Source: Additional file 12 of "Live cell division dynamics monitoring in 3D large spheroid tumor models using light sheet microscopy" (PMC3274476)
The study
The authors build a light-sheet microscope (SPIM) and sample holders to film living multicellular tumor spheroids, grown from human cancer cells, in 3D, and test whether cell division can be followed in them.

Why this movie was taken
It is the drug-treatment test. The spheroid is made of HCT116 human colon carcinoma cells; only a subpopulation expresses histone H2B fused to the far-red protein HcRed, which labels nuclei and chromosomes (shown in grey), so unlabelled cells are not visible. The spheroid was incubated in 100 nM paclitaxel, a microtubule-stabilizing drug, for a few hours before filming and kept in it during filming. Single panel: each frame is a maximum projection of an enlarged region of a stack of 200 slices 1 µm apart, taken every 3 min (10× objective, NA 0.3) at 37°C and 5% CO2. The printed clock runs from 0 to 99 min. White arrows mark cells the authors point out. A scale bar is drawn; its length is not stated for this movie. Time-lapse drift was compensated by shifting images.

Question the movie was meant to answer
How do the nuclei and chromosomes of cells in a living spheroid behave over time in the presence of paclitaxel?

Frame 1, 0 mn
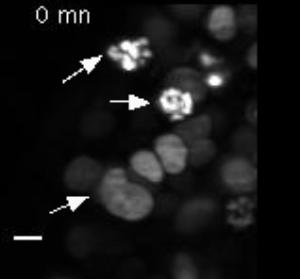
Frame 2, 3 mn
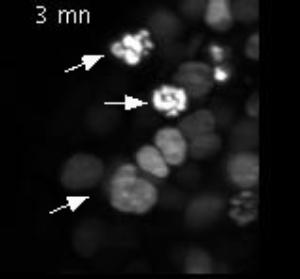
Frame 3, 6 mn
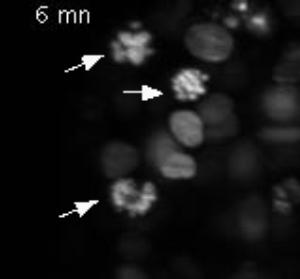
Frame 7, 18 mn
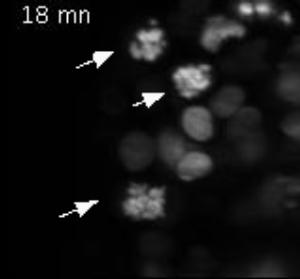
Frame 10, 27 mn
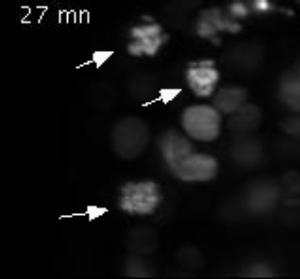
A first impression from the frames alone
Chromosomes alternate between a compact ring and a scattered mass without anaphase. Frames: H2B-HcRed chromatin forms a ring with a dark centre at about 0, 33, 48, 60 and 87 min. It loosens into separate clumps at 63-72 and 93-99 min and partly regathers at 75-87 min. A row of small clumps also stands apart at 24-27 min and rejoins. Knowledge: paclitaxel suppresses microtubule dynamics, so a fixed prometaphase figure would be the simple expectation. Inference: one long-lived microtubule organizing centre may repeatedly lose and recapture chromosomes (cycles of cohesion and scatter), so the arrest would be dynamic. The field also drifts back and forth, so a flat rosette seen alternately end-on and obliquely could produce part of this.

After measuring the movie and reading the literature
Arrested chromosomes keep shifting; two frames are repeats
In a paclitaxel-treated tumour spheroid one arrested cell's chromosomes keep rearranging without separating, but the apparent ring-scatter-ring cycle is partly created by two earlier images repeated at 36 and 69 minutes, and what is left is not a demonstrable cycle.

Paclitaxel stabilizes microtubules and holds cells in a mitosis they cannot finish. The first reader saw one arrested cell alternate between a chromosome ring and a scattered mass and suggested repeated loss and recapture by one organizing centre. The tests that would settle this, three-dimensional shape in the original stacks, a microtubule or centrosome label, and untreated cells held in mitosis, cannot be run here. The film alone does not show a cycle.

The cell does remain condensed without anaphase in all 34 frames, and its appearance changes. But 2 of 34 frames are out of sequence. The 36-min image repeats the 15-min one and the 69-min image repeats the 48-min one, in 4 of 4 objects tested: three mitotic cells (0.983-0.996) and an interphase neighbour (0.985-0.989). Genuine consecutive pairs reach at most 0.975 for the middle cell. In the lower cell the two copies are the best of 561 pairs. In the 3D rendering, the 48/69-min copy is confirmed (overlap 0.893, shading 0.906), but the 15/36-min copy is not (0.788, below the 0.852 of real neighbours), although it looks alike. There is also a break between 3 and 6 min, where three objects match poorly (0.60-0.66).

So the regathering at 69 min is false and the ring at 0 min cannot be joined to later ones. The copies do not explain everything: with them removed, two hollow episodes remain, about 33-51 and 78-93 min, separated by a looser phase. Two episodes in one cell are not a cycle, and no periodicity is detected (p=0.86, low power). A simulated unchanging rosette varies as much in the same index. The index does not follow field bearing (rho -0.01), but outline solidity does (rho 0.43), so changing view remains a live rival. A slow loosening I first proposed is withdrawn: it is not significant before 84 min, and the lower cell becomes more compact instead.

The real part is already in the source paper, which reports continuous movements of unaligned chromosomes during the block. Known work offers candidate causes, none tested here: paclitaxel asters coalesce in living cells (PMC4015978), and rosettes form normally in taxol (PMC5832872). Cohesion fatigue is unlikely because taxol inhibits it (PMC3149067). What is left as new is a caution about this film: omit 36 and 69 min, and do not trust the 3-6 min interval. Why the frames repeat, perhaps as registration references, is inference.

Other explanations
(1) Tilt or rotation of an unchanging rosette: about 30% as a major contributor to the remaining ring changes. For: field bearing swings -14 to +16 degrees; simulated rosettes give mean 0.85-1.04 across tilts with SD 0.13-0.24 between random arrangements, so the index cannot tell tilt from reshaping. Against: index does not follow bearing (rho -0.01, p=0.95) or neighbour area (0.04); but solidity does follow bearing (rho 0.43, p=0.016) and cell-nucleus distance (0.52, p=0.003), which favours this rival. Out-of-plane tilt untested.
(2) Repeated loss and recapture by one organizing centre (first reader): about 5%. For: two hollow episodes. Against: no recurrence statistic, no microtubule or centrosome label.
(3) Paclitaxel aster merging or reshaping: about 30% as cause of real movement, untested. For: asters coalesce in live HeLa at 12 nM (PMC4015978). Against: less coalescence at 10-50 times the arresting dose.
(4) Cohesion fatigue: about 5%. Scattering there follows full alignment and is inhibited by taxol (PMC3149067).
(5) Stretching by stage or scan motion: contributes, since the interphase neighbour also varies (Rg CV 4.5%), but sizes of the two are not positively correlated (rho -0.25, p=0.15; widths rho -0.36, p=0.04).

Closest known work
Nearest: PMC3274476 (source, opened): same cells; already states continuous chromosome movement during the paclitaxel block. Left as new: only the two repeated frames and the 3-6 min break, a data caution rather than biology. PMC4015978 (opened): asters coalesce in live paclitaxel-treated HeLa; tubulin, 12 nM. PMC5832872 (opened): rosette forms normally in taxol; a ring is expected, no cycling in passages read. PMC3149067 (opened): scattering after metaphase arrest, inhibited by taxol; differs as cells here do not align. PMC7286290 (opened, no paclitaxel match): 3D light-sheet mitotic screening. PMC2719800 (abstract only): spindle pole coalescence in colorectal cancer cells.

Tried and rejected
Whole-field integer-shift correlation did not flag the copies (6-13 r=0.757, 17-24 r=0.863): burnt-in arrows, clock and scale differences; replaced by local patches with scale search. Whole-field affine fit returned no output. Periodicity: none found, low power. Centre/annulus index as a ring measure: non-specific in simulation. One-way loosening, which I first reported as part of the explanation: withdrawn, not significant before 84 min and opposite in the lower cell. Claim that S13 carries both copies: narrowed to 17-24 only by measurement.

